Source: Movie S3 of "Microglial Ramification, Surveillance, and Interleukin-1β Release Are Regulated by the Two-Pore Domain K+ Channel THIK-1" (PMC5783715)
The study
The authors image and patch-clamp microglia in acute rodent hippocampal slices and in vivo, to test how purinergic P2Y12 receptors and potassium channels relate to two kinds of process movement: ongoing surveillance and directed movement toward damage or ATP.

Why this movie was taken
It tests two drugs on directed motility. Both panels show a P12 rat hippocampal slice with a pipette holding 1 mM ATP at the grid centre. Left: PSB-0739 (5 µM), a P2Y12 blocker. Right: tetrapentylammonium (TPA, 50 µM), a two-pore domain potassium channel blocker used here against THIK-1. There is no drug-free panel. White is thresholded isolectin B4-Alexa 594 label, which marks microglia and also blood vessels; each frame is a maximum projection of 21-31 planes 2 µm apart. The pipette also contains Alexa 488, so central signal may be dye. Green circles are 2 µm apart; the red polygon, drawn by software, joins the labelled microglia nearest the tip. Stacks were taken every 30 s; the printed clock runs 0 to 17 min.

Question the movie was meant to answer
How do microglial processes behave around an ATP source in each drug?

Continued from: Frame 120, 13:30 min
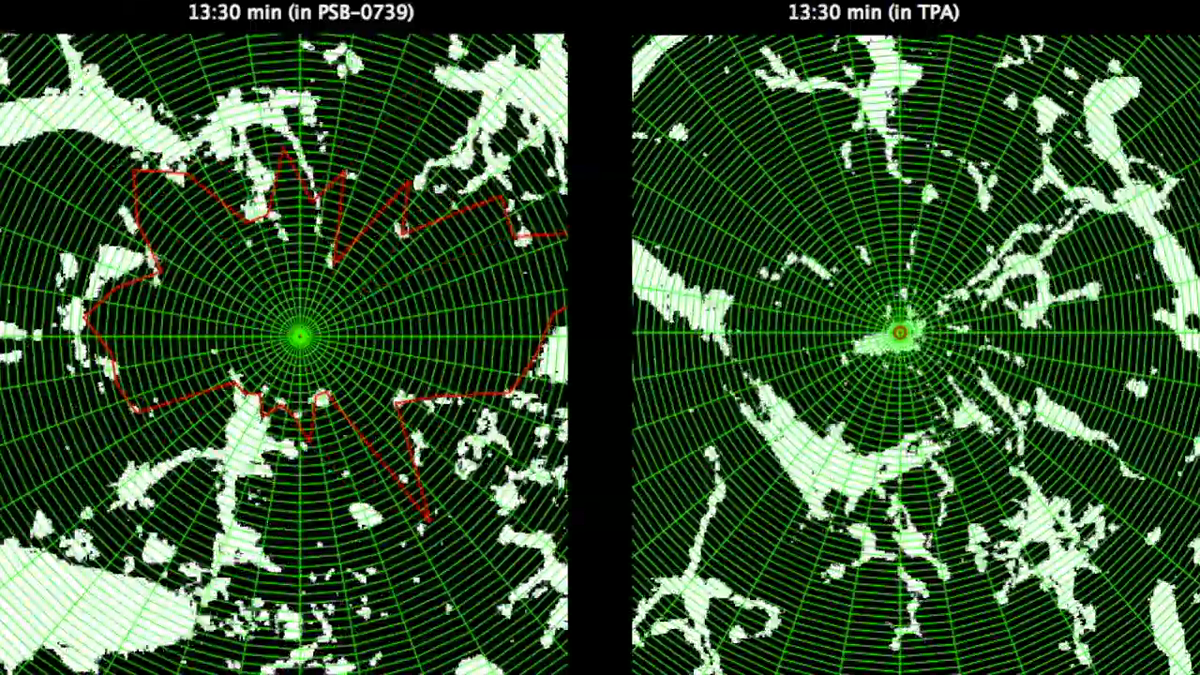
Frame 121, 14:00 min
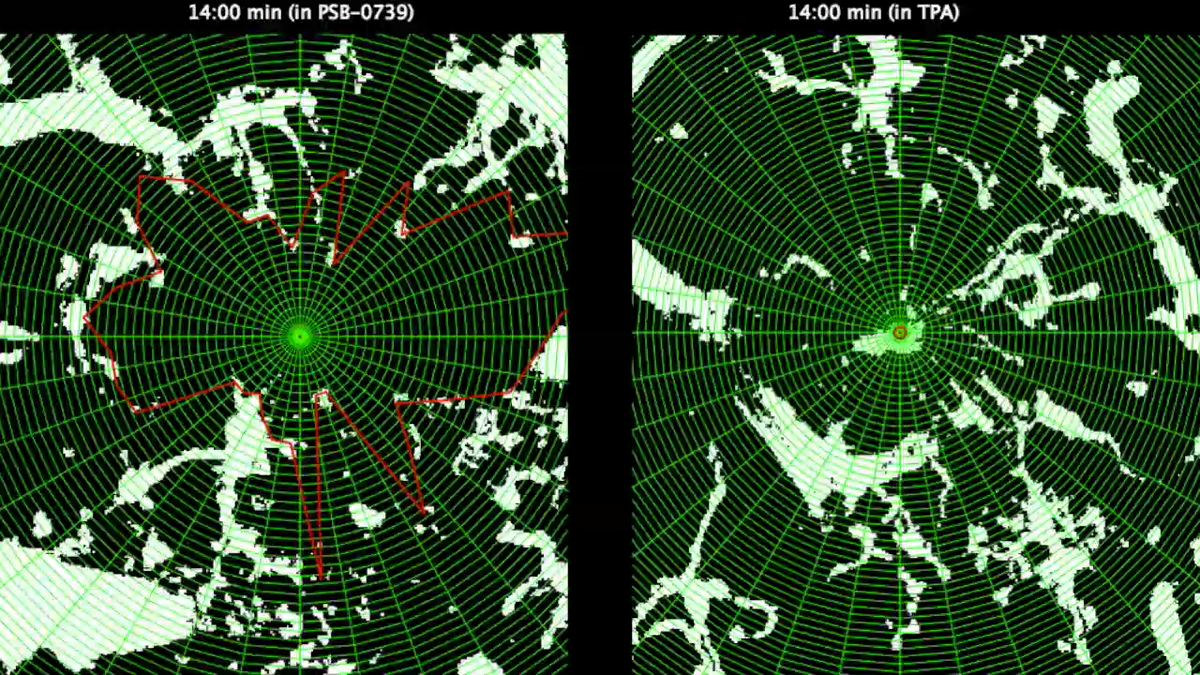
With PSB-0739, microglia lose a process near the ATP source while extending one elsewhere, so their remodelling still has no shared direction. The curled process beside the nearest cell's source-facing end falls to a few specks, probably by retraction or by thinning below threshold. The spiky protrusion on the opposite corner persists at about the same radius. At its far end, the same cell lengthens its blunt sideways branch by about 4-5 µm, roughly where an earlier one had shrunk to a stub. Regrowth at that site fits repeated surveillance, probably driven by local actin assembly, rather than attraction, because the branch runs across the gradient and not up it. The polygon's new outward spike follows from the curled process's remnants dropping out of the count, while its inward notch above the source rests on one small fragment.

With TPA, the gathered processes stay at the source and the larger branches hold position, with only minor reshaping farther out. Retention therefore continues about seven minutes after closure.

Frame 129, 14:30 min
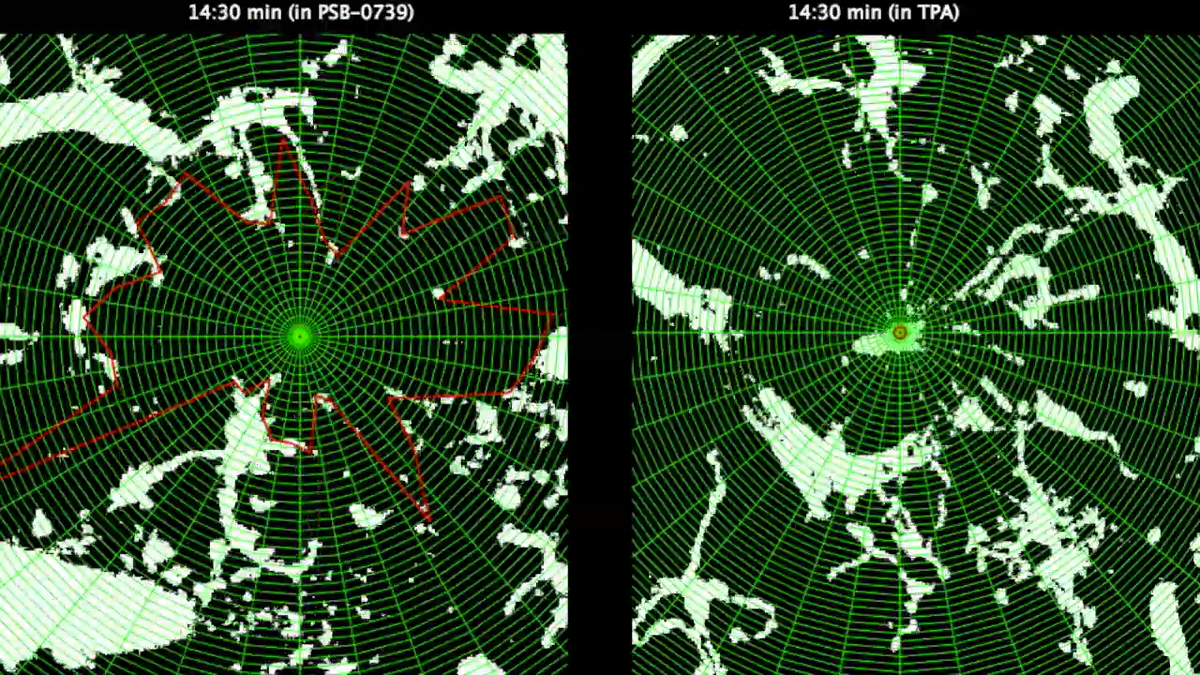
With PSB-0739, microglia keep exchanging processes, but one exchange now brings a tip closer to the ATP source. The nearest cell puts out a pointed process from the corner of its source-facing end nearest the tip, through a row of specks, giving that end two horns. It is separate from the earlier curl, whose remnant still lies to one side. The new horn ends about 9 µm from the source, roughly 3 µm closer than any of this cell's label in the previous stack. Such fast growth could be refilling of a thin remnant, and one step is not evidence of guidance. A side stub on that cell lengthens by roughly 5 µm across the gradient. At its far end, the blunt sideways branch shrinks as nearby fragments join into a thinner, upturned one.

Above the source, the beaded prong becomes continuous down to a fragment already present, so little of that is true inward growth. An isolated spot newly counted off to one side could be a process tip crossing threshold. The polygon's long outward spike again reflects lost fragments.

With TPA, the gathered processes remain at the source. A looped process farther out opens and its shafts reshape slightly, so local remodelling continues alongside retention.

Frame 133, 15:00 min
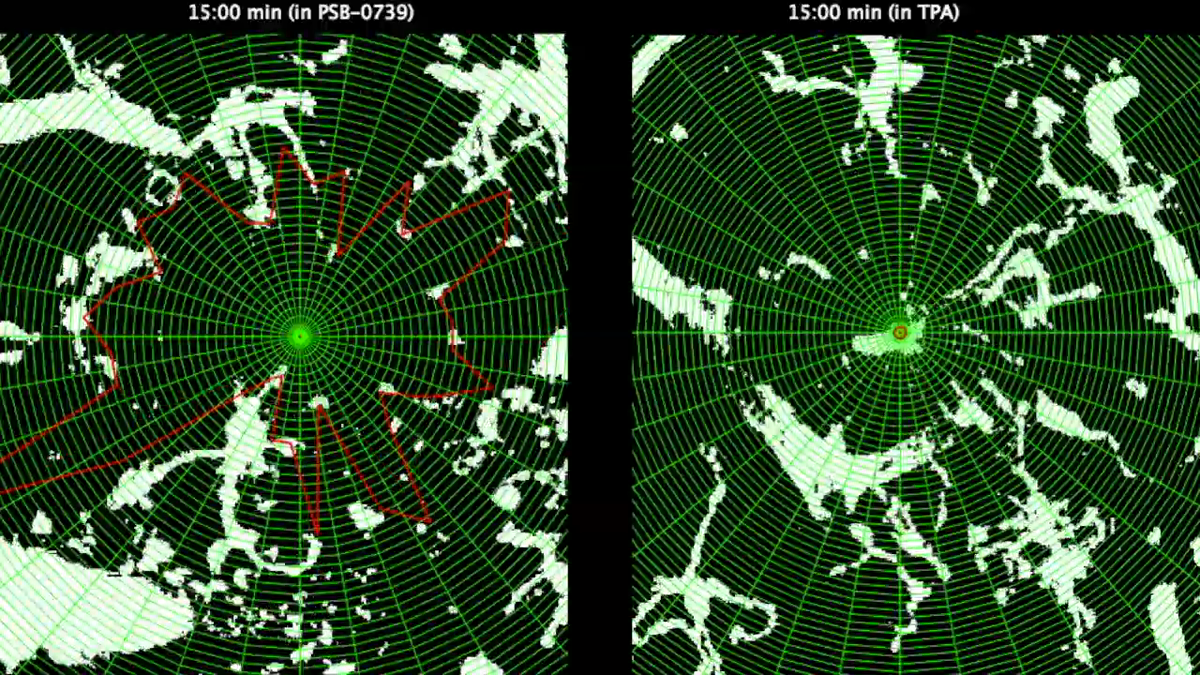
With PSB-0739, microglia still trade one process for another: one tip gains on the ATP source while nearby ones fall back. Of the nearest cell's two horns, the one closer to the source narrows and lengthens inward by roughly 2 µm, to about 7 µm, its second advance in a row, while its partner breaks down to specks. The side stub that had grown across the gradient shortens by about as much as it gained. The single inward tip could be weak residual guidance through incomplete block, but it is better read as surveillance unless it persists and others follow. At the far end of that cell, the upturned branch thickens into a smooth hook.

Above the source, the prong that had just become continuous breaks again, leaving its inner fragment in place, so that joining was thin membrane hovering near threshold. The polygon's new outward spike reaches the hook because the stub and small fragments left the count.

With TPA, the gathered processes remain at the source. The thin shaft from above fades to scattered beads without the cluster dispersing, so retention continues about eight minutes after closure.

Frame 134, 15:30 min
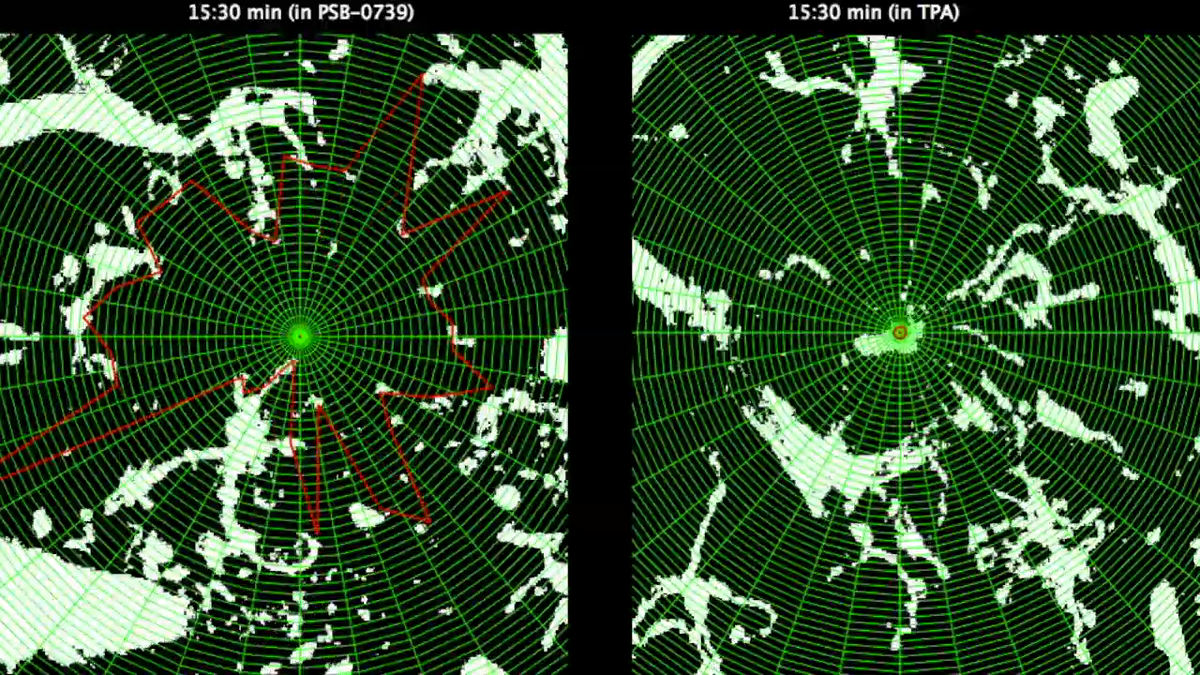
With PSB-0739, one microglial process keeps gaining on the ATP source, the most persistent inward growth near this source in several minutes. The nearest cell's slender horn advances about another 2 µm, to roughly 6 µm from the centre, staying attached to the cell body as it thins. Three consecutive advances make chance surveillance a weaker explanation than I suggested at 15:00. Residual guidance through incomplete block is now plausible, although a single exploratory process could still do this and dye near the pipette could exaggerate the final stretch.

There is still no collective response. The broad process above the source lengthens inward by about 2 µm, to roughly 24 µm, and two fragments on the opposite flank shift inward by only 1-2 µm, while the partner horn refills into a short prong at about its old radius. The polygon's new outward spike comes from small fragments above the source leaving the count.

With TPA, the gathered processes and larger branches are essentially unchanged, so retention continues.

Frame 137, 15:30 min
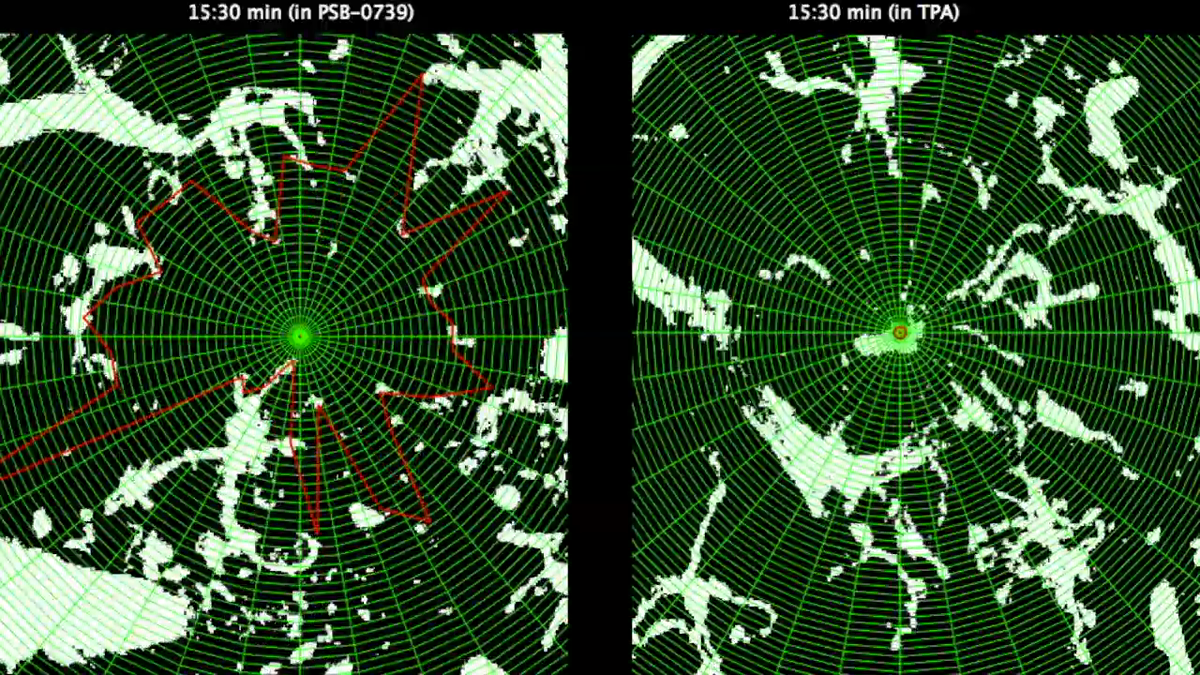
Neither slice changes over this interval: the clock stays at 15:30 and the same image stack is being held. The stillness therefore says nothing about whether microglia have paused.

With PSB-0739, the nearest cell's slender horn is still the only process close to the ATP source, and the other fronts keep their wide spacing. This is not independent evidence that the horn persists. The choice between weak residual P2Y12 guidance and a single surveillance excursion depends on whether the next stack shows it holding, advancing or withdrawing, and whether neighbours join it. With TPA, the gathered processes are likewise unchanged, which adds no further retention time.

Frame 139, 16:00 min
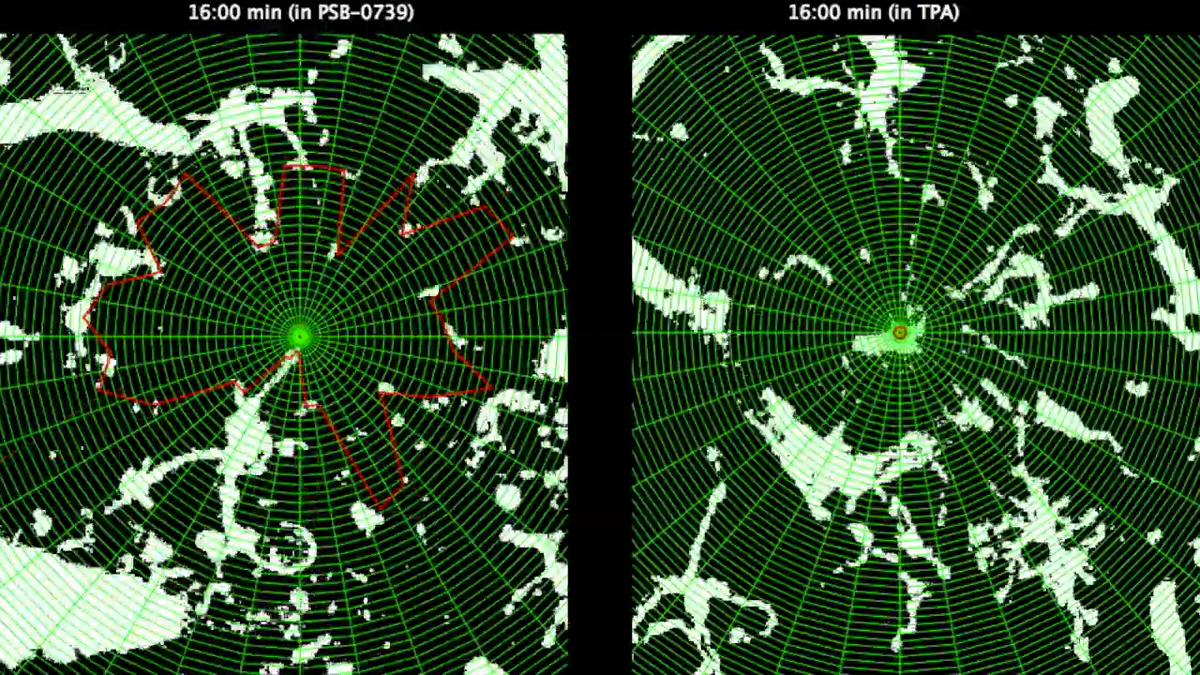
With PSB-0739, one microglial process nearly reaches the ATP source while another moves inward well behind it. The nearest cell's slender horn advances roughly another 3 µm, to about 3 µm from the centre, and its beaded shaft fills into a continuous strand. At the same time, the broad process above the source lengthens by about 3 µm, to roughly 22 µm. A fourth advance in a row, backed by a thickening shaft and a second process growing inward, makes residual guidance more plausible. PSB-0739 is a competitive blocker, so concentrated ATP and its product ADP might partly overcome it near the tip, but a surveillance process re-entering space this cell occupied at the start would look similar, and the process above has reached this far before and withdrawn. Dye could add to the last stretch, though not to the filling shaft.

The same cell's partner horn shortens by 1-2 µm and its side stub nearly detaches, and the other fronts hold their spacing. The lost outward spikes mainly reflect recounted fragments.

With TPA, the processes stay gathered about nine minutes after closure, with only minor reshaping of outlying branches.

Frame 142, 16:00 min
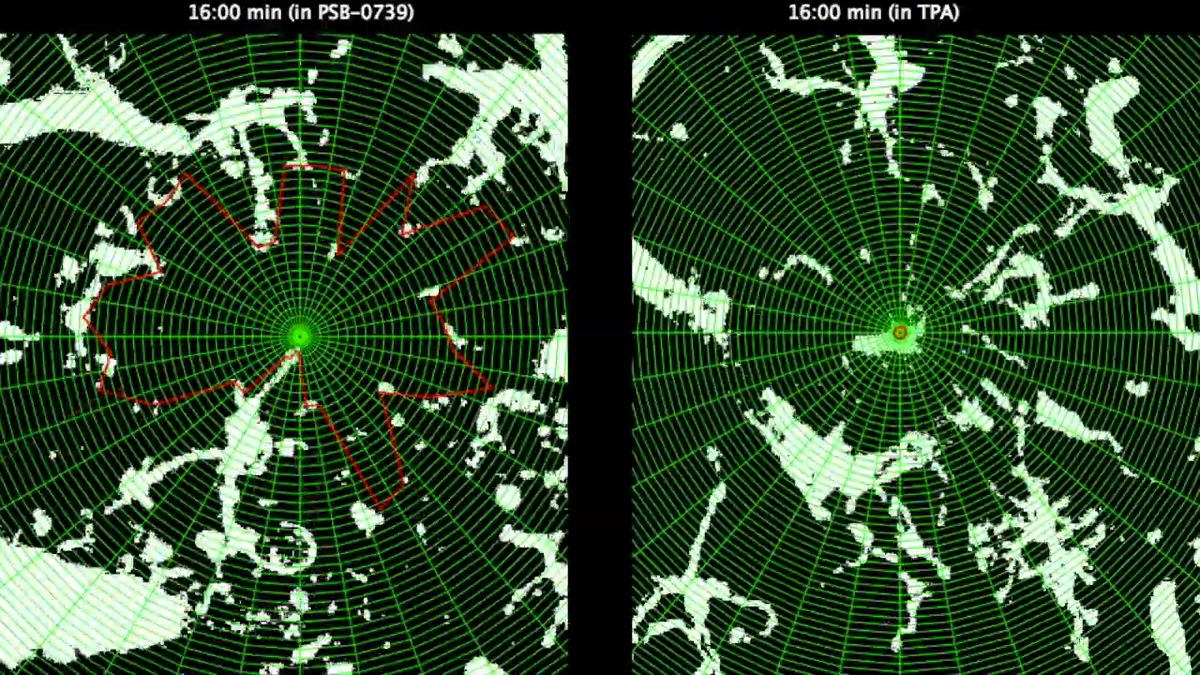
Neither set of microglia can be followed further here, because the clock stays at 16:00 and the same image stack is held. The lack of movement is not a pause in motility, and it adds no retention time in TPA.

With PSB-0739, the nearest cell's slender horn still ends about 3 µm from the ATP source, with the broad process above still about 22 µm away and the other fronts spread widely. The held stack cannot show whether the horn's approach is stable. If P2Y12 signalling has partly escaped the block near the tip, the horn should stay or thicken and neighbouring processes should keep growing inward; lone surveillance processes would more likely withdraw, as the forked prong did by 12:00. With TPA, the processes remain gathered at the source, so the contrast between one process arriving late and a closed ring by about 7:00 stands as before.

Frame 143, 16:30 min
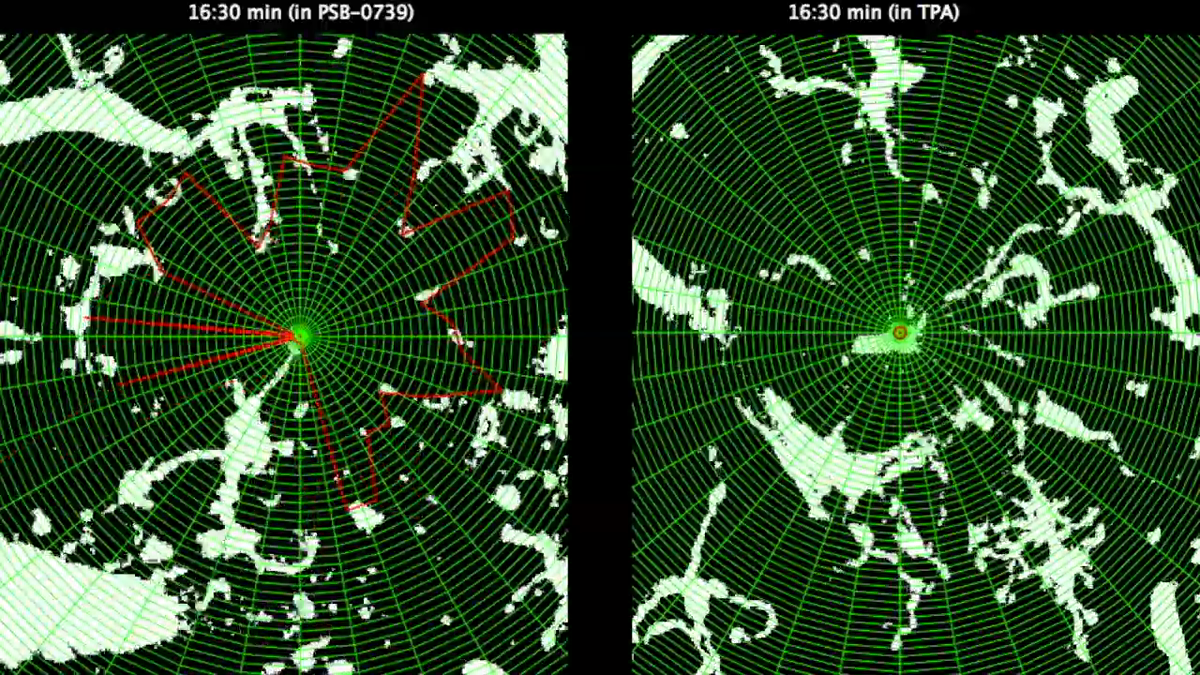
With PSB-0739, one microglial process now reaches the edge of the ATP source, still the only one to arrive. The nearest cell's slender horn gains up to 1 µm, its end swelling into a small patch while the shaft behind it thins without detaching. In TPA too, shafts thinned as label gathered at the source, so this process is probably also moving membrane into its tip. The broad process above also gains about 1 µm, to roughly 20 µm. Advances by the horn in five successive stacks, with a second process moving the same way, favour weak residual P2Y12 guidance over a chance excursion, although dye may contribute to the patch.

Other neighbours do not join. The same cell's partner horn curls sideways at about its old radius, and the loop at its far end opens into a hook. The polygon's spikes to the centre beyond the horn have no processes beneath them and probably come from the central patch being counted in adjoining sectors.

With TPA, the cluster stays at the source more than nine minutes after closure, and a shaft leading toward it becomes more continuous.

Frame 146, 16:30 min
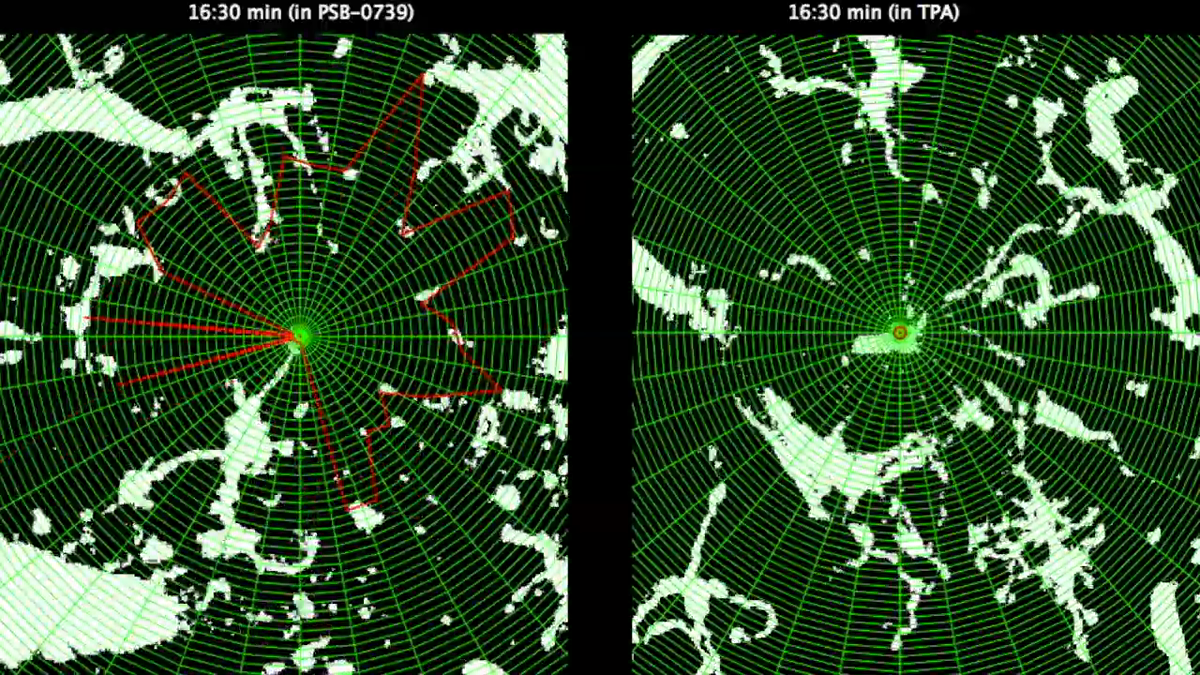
Neither set of microglia can be followed further here, because the clock stays at 16:30 and the same image stack is held. The stillness is not a pause in motility: it cannot show whether the PSB-0739 horn has made a stable contact, and it adds no retention time in TPA.

With PSB-0739, the nearest cell's slender horn still ends in its small patch at the edge of the ATP source, while the other fronts remain spread widely around it. That the lone arrival belongs to the nearest cell does not settle its cause. If agonist is partly outcompeting the blocker, cells closest to the tip should escape first, but they also have the shortest distance to cover by chance. Further inward growth of the process above, joined by other neighbours, would favour escape from the block; withdrawal of both would favour surveillance. With TPA, the processes are still gathered tightly around the source.

